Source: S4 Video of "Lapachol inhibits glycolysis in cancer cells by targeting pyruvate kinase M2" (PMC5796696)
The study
The authors treat cultured human melanoma cell lines with lapachol, a natural compound used in traditional medicine, and test its effects on glycolysis, the glycolytic enzyme pyruvate kinase M2, respiration, proliferation and survival.

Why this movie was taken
It is one of four live-cell movies of MEL103 melanoma cells (NRAS mutant): vehicle control, lapachol, DNP, and the two drugs together. This one is the combination, lapachol (20 µM) plus the mitochondrial protonophore 2,4-dinitrophenol (DNP, 10 µM). The drugs were given overnight (about 12 h) before imaging, so the movie does not show their addition. Cells were incubated with 5 nM TMRM, a dye used to report mitochondrial membrane potential (red). Single panel, spinning-disk confocal, 37°C, 5% CO2. The printed clock, read as h:min:s, runs from 00:00:00 to 03:58:00, about 2 min per frame over 120 frames; the methods instead say every 3 min for 3 h. No scale bar is visible in the frames supplied.

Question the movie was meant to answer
What is the state of mitochondrial membrane potential, as reported by TMRM, in cells treated with both drugs, and does it change during imaging?

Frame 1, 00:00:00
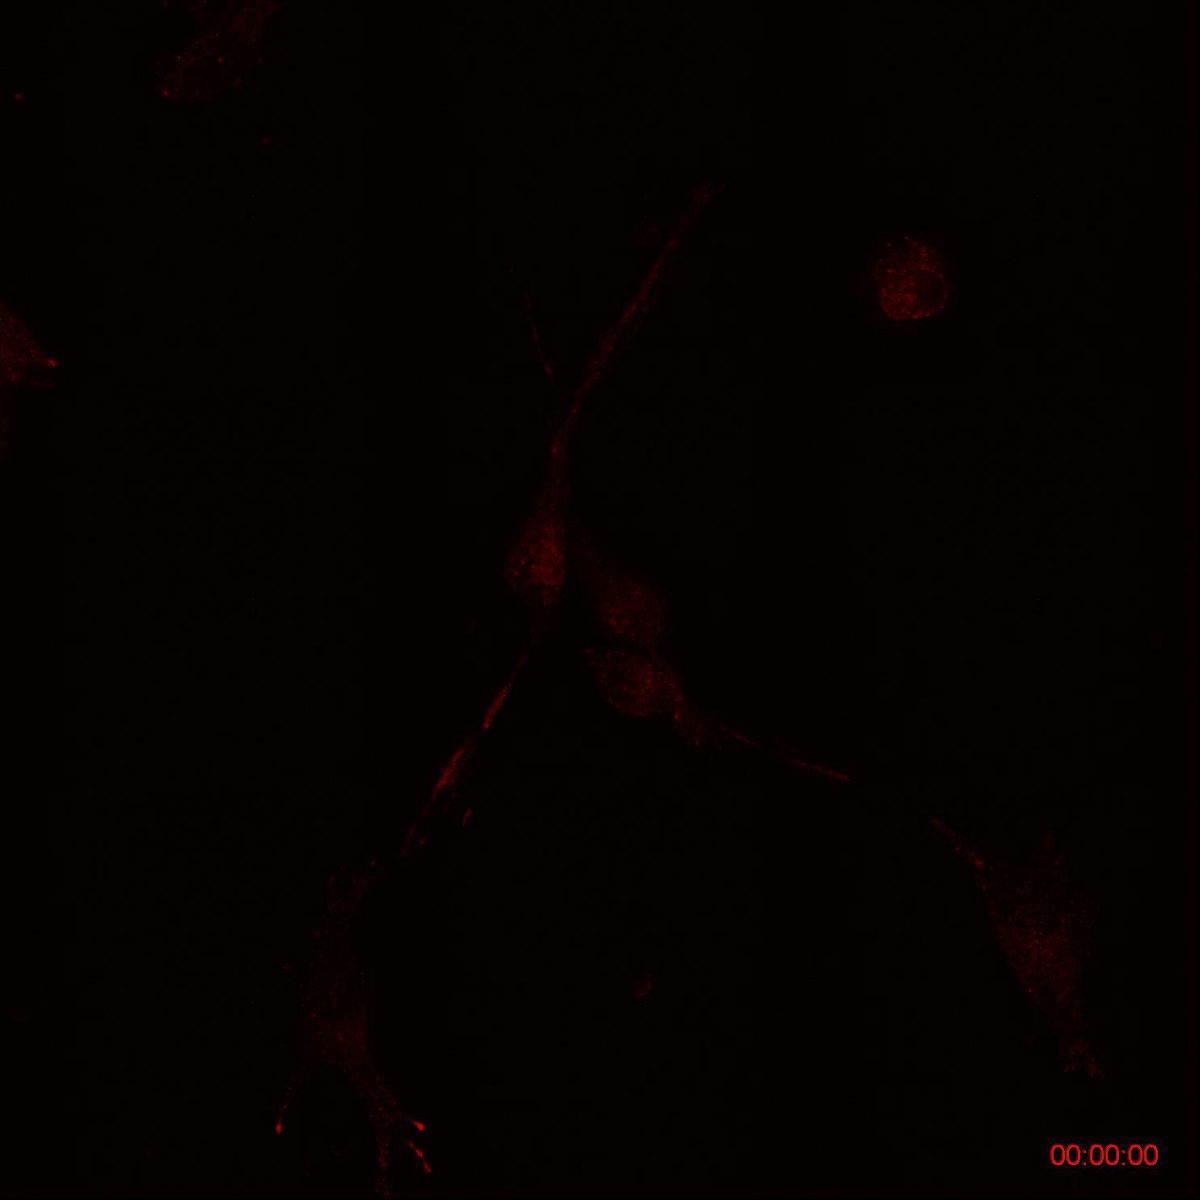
These MEL103 melanoma cells make ATP by glycolysis, in which pyruvate kinase M2 catalyses the last step, and by mitochondrial respiration. The respiratory chain normally pumps protons out across the inner membrane, and the resulting potential drives ATP synthase. TMRM, a permeant cation, concentrates in the matrix according to that potential and to the plasma membrane potential. DNP carries protons back in, so respiration is uncoupled from ATP synthesis and the potential tends to fall. Lapachol is being tested for effects on glycolysis, so the combination asks how mitochondria fare when both ATP routes may be under pressure.

After about 12 h in both drugs, the mitochondria hold little TMRM: the cell bodies show faint haze and fine grains, where cells in the companion vehicle movie show bright, filamentous networks several times stronger on the same display scale. Some potential probably persists, because grains and short streaks stand out along the processes, at some tips and around one central cell's nucleus, although nonspecific dye binding could contribute. That the two movies share exposure and display settings is not documented, so the difference suggests depolarization but does not measure it.

Most cells are still spread, with long, thin processes that suggest a maintained cytoskeleton. One isolated cell is round, with grains surrounding a dark area, probably its nucleus or a vacuole; it could be stressed, poorly attached or entering division.

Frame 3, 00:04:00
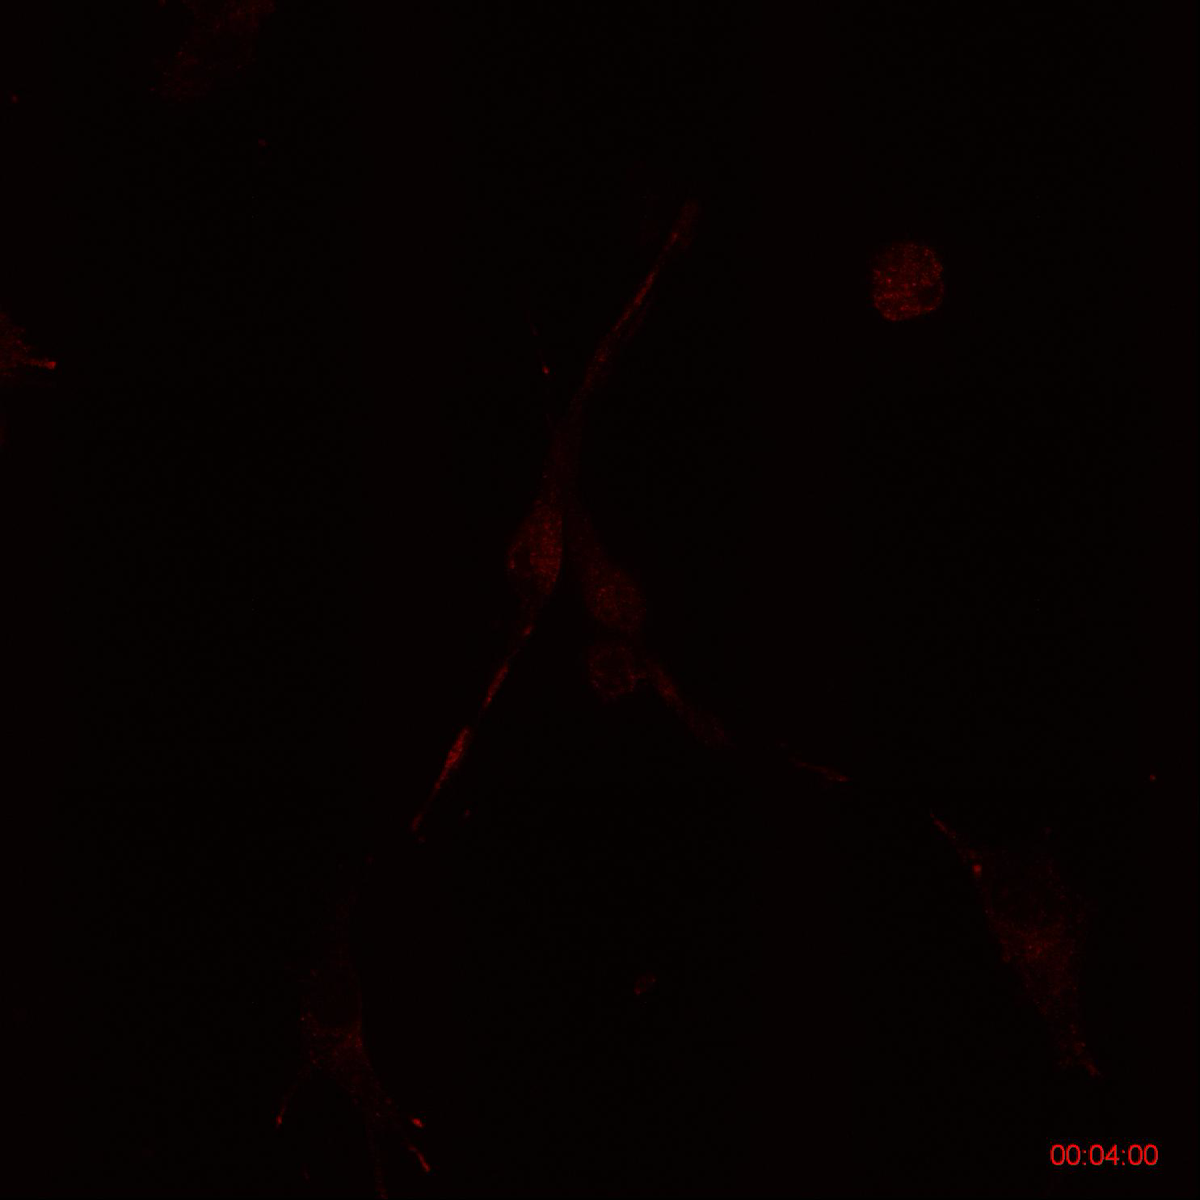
Mitochondrial TMRM stays low over these four minutes, with no sustained rise or collapse. Grains and streaks persist in the long processes and in the round cell, while some fine processes and the lower-left cell fade at two minutes and partly return at four. A small focal shift explains that better than a loss of potential.

The clearest change is in the lower part of the central pair. What looked like one oval body resolves within two minutes into a small round body, a ring of faint signal about a dark centre, and a separate stretch of process running beside it. A small round cell lying against its neighbour's process is therefore likelier than one cell contracting; its dark centre is probably the nucleus, which excludes mitochondria. The neighbour's long outer process meanwhile loses its middle, so that only a short TMRM-positive outer piece stays in place. It may have thinned, emptied of mitochondria or broken. Nothing here establishes division or death.

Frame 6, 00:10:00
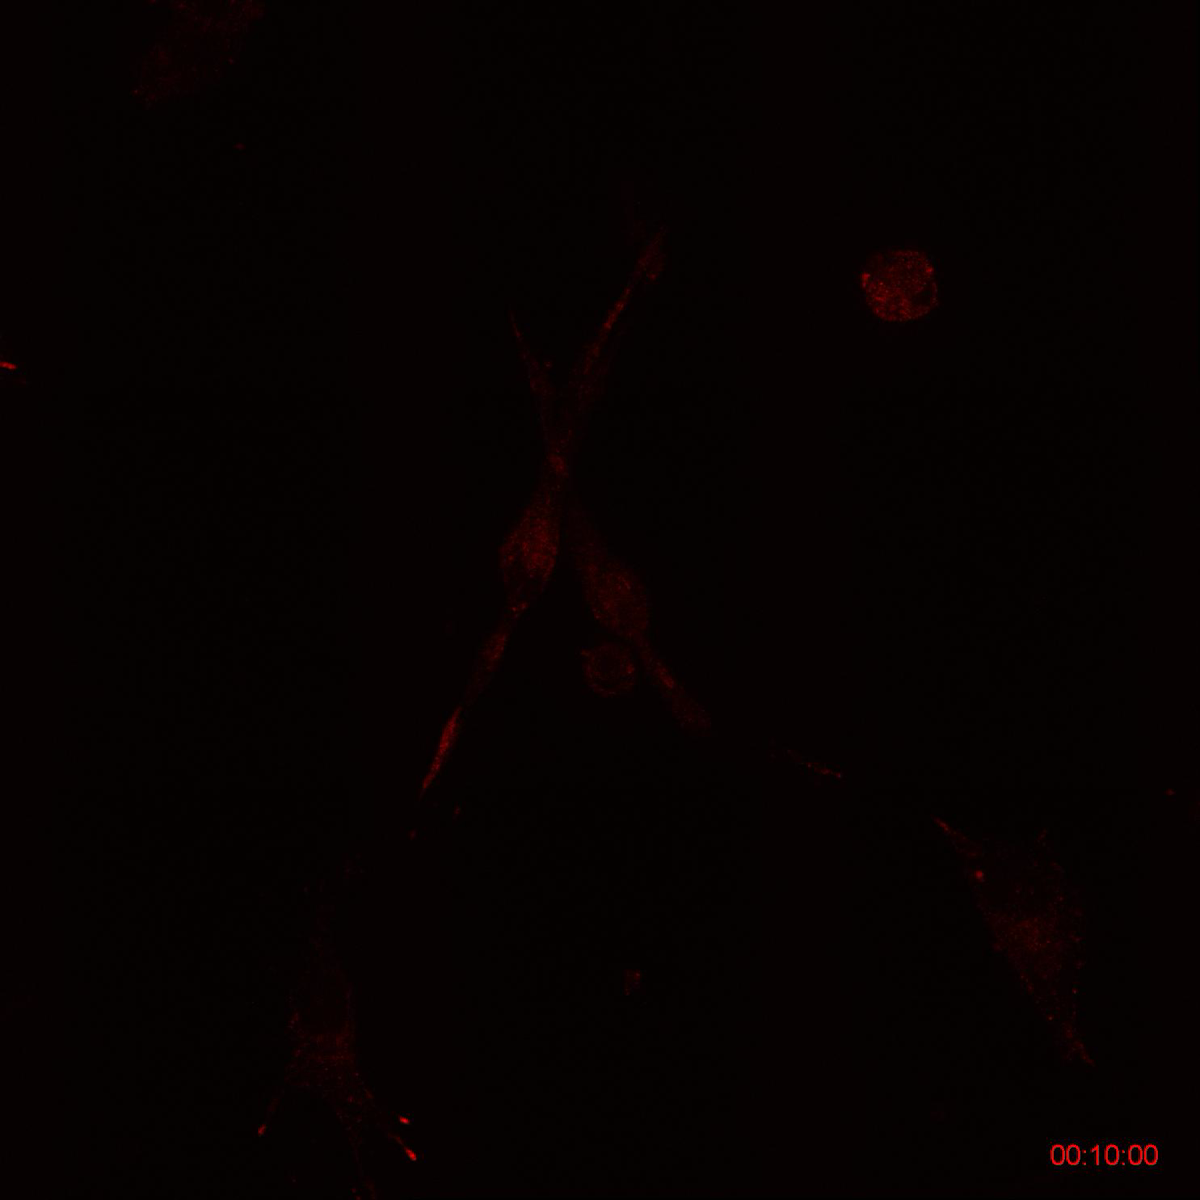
The cells keep remodelling their shape while mitochondrial TMRM stays low, so the cytoskeleton remains active despite both drugs. At the top of the central pair, a second process fills in: an isolated grain with a faint trace becomes a tapered branch joined to the first, making a fork by ten minutes. It could be growing from one cell, or mitochondria could be moving into a process that already existed, though a focal change would also reveal it gradually. Meanwhile the longer process draws its tip back, and the cell at the left edge withdraws almost out of view, leaving only its bright tip.

The lower outer process now runs continuously into the upper oval body and past the faint ring, which confirms that the ring is a separate small round cell, or a fragment, beside the right central cell.

The isolated round cell stays round, its mitochondrial grains shifting around a dark, dye-poor region.

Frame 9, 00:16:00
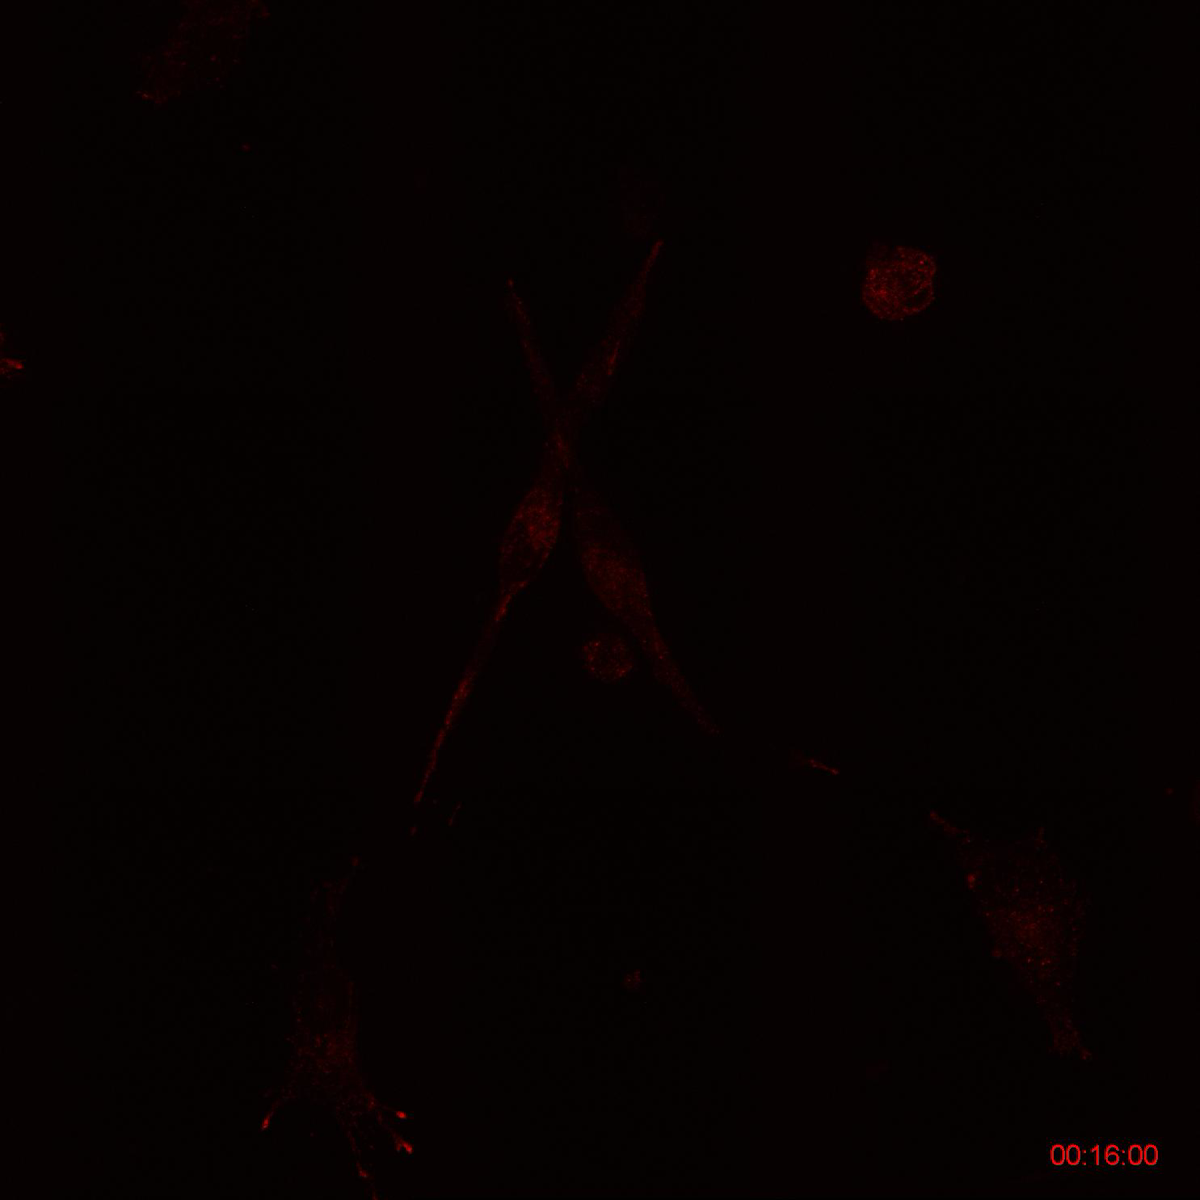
The two central cells keep moving while their mitochondria hold little TMRM, so enough ATP probably remains for the cytoskeleton to work. The upper fork now reads as two elongated cells crossing, rather than one cell branching: each spindle-shaped body seems to continue through the crossing into the opposite arm. The newer arm has lengthened and become continuous, and both bodies shift a little toward the crossing while the isolated round cell barely moves. That fits polarized migration, with actin-driven extension ahead and the body following. The rear process of the right-hand cell tapers from a blunt end, and the swollen, TMRM-rich stretch in the other cell's rear process thins and dims, probably as mitochondria spread out or the process stretches, though a local fall in potential is possible.

The round cell now shows a thin rim bounding its dye-poor pocket, which suggests a vacuole or an off-centre nucleus. TMRM shows no sustained, field-wide change.

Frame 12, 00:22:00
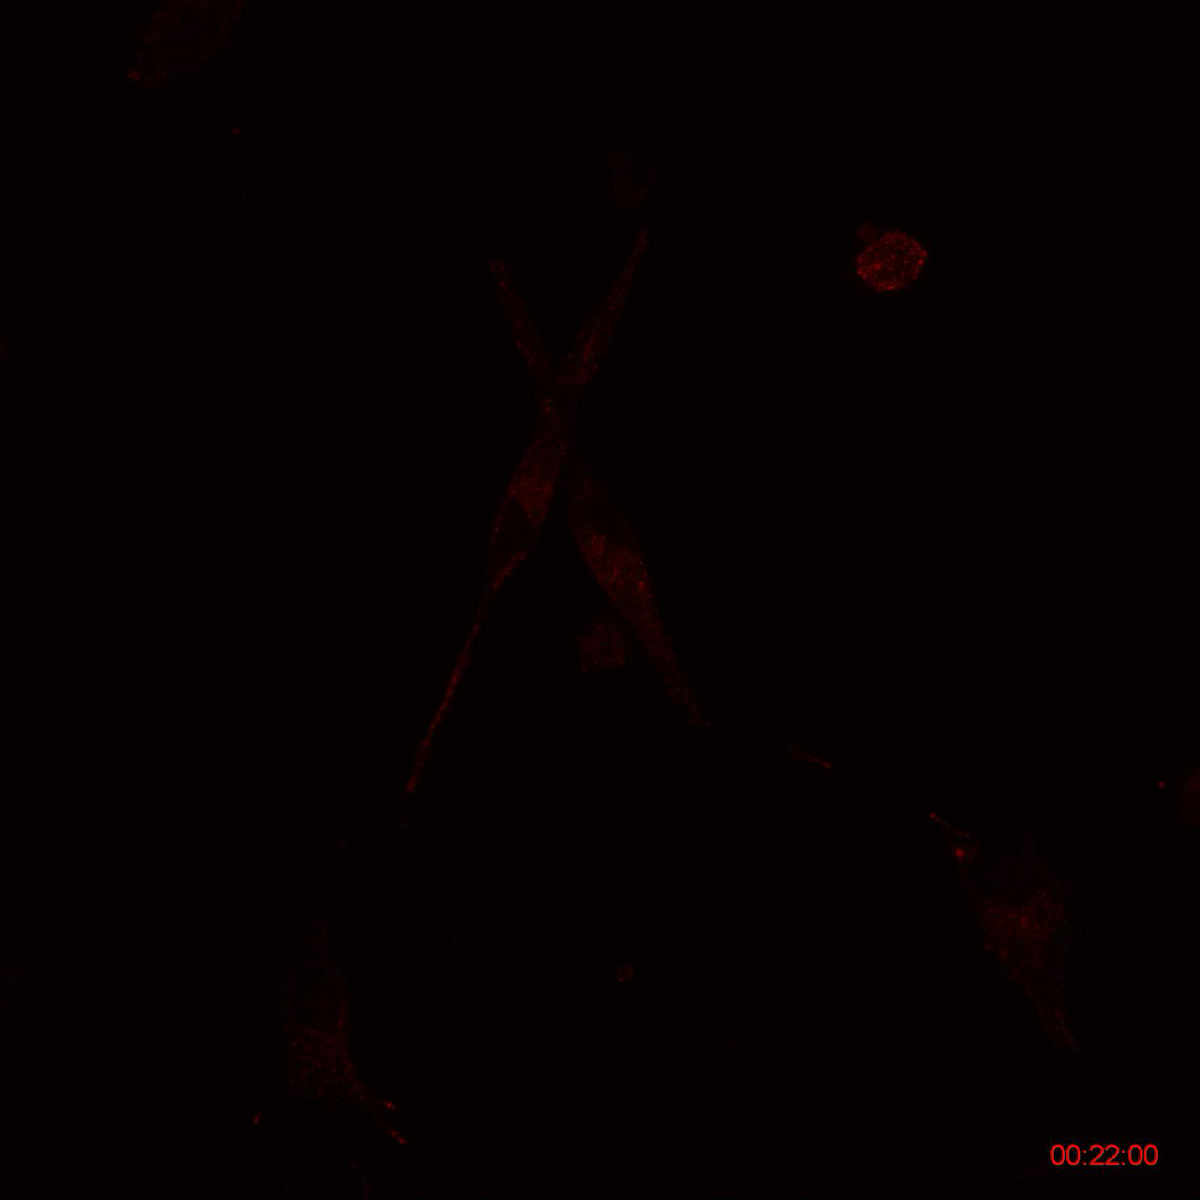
The isolated round cell has lost its dye-poor pocket. The thin-rimmed bulge stays clear for about four minutes, then disappears within two, leaving a smaller oval packed with TMRM-positive grains and a faint lobe beside it. That suggests a bleb pulled back by cortical actomyosin, or a collapsed vacuole, more than the off-centre nucleus I suggested earlier, although a rolled cell or new optical section could look similar. Its retained TMRM argues against complete loss of potential, but it does not rule out stress.

In the left central cell, mitochondria gather on the crossing side of an emerging dark oval, probably the nucleus, and its body edges toward the crossing. Other migrating cells can place mitochondria ahead of the nucleus; this cell may be doing so. Its perinuclear TMRM, the brightest of any spread cell body at the start, is now about a fifth lower than at 16 minutes. Both cells' leading arms gain little further ground.

The lower-left cell dims and its lowest process drops from view, but TMRM elsewhere persists, so this could be local depolarization or focus, not a field-wide collapse.

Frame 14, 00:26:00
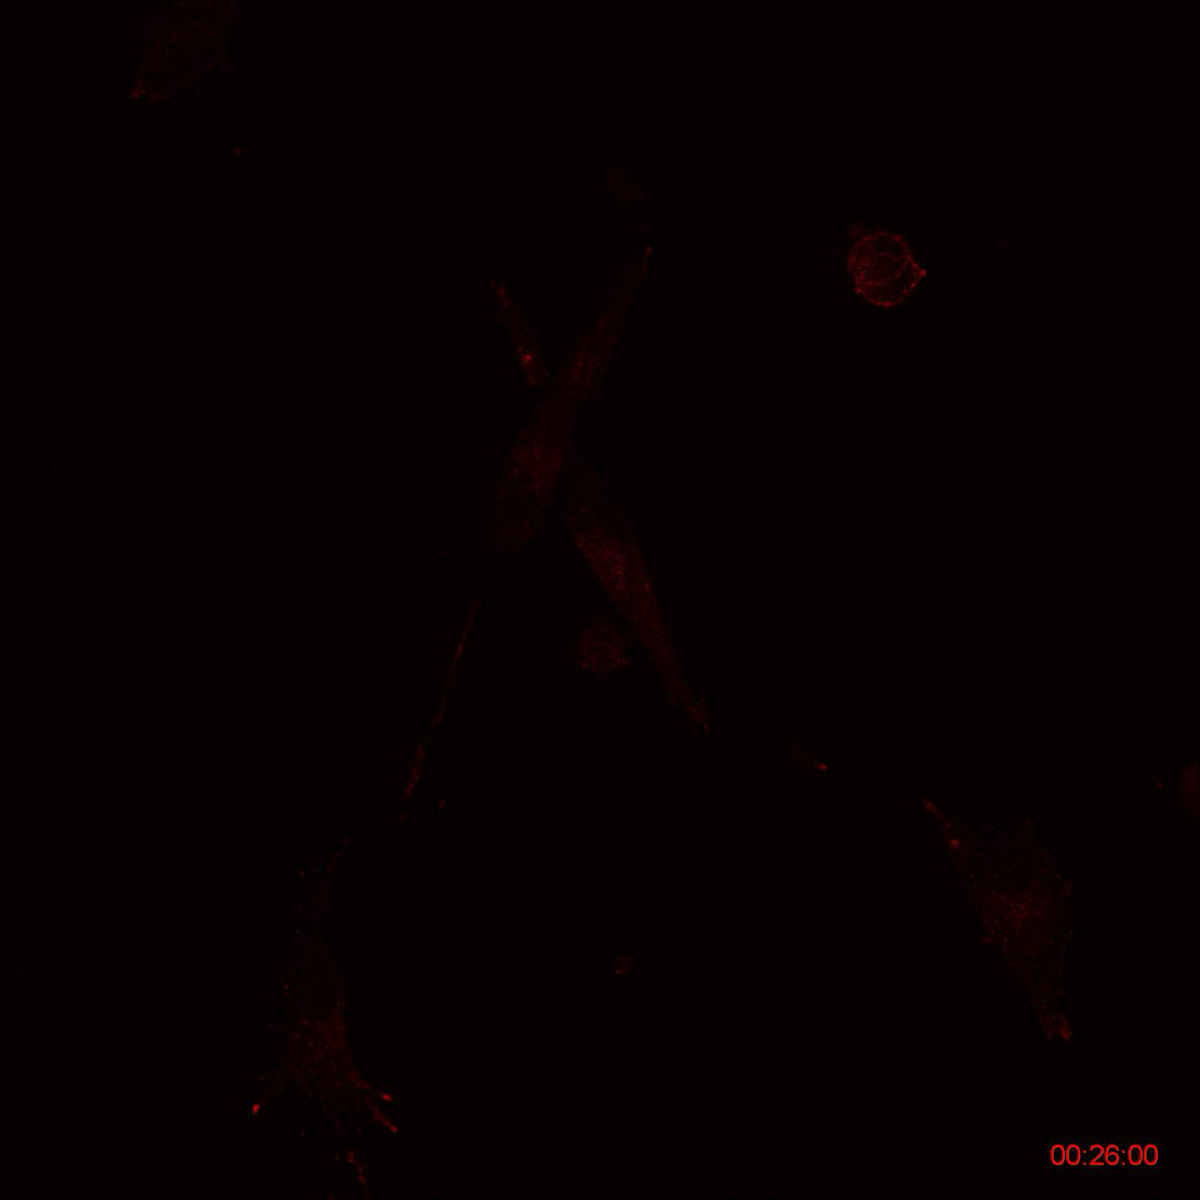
The left central cell is losing mitochondrial TMRM. Its perinuclear signal drops by about another quarter in four minutes, while the lower-left and lower-right cells hold theirs and the lower-left tips are sharp, so a field-wide focal shift is a poor explanation. Its mitochondria could be depolarizing, or spreading out as the body flattens and broadens.

The same cell appears to be separating its body from its rear process. Within two minutes the tapered rear becomes a rounded end behind the dark, probably nuclear, oval, and a TMRM-poor gap opens along the process. The outer segment stays in place but thins and dims. A migrating cell could do this by contracting its rear while the tail remains attached, emptying the neck of mitochondria. A thin bridge below detection or outside the focal plane could still join them, so severing is not established.

The round cell regains a dye-poor pocket by 24 minutes, then by 26 widens into a lattice of TMRM-positive strands around several dark spaces. Its earlier loss of the pocket was therefore temporary; shifting vacuoles or repeated blebbing fit, as would cell rotation.

The lower-left cell recovers TMRM signal and its lowest process reappears, so its earlier dimming was probably focal.

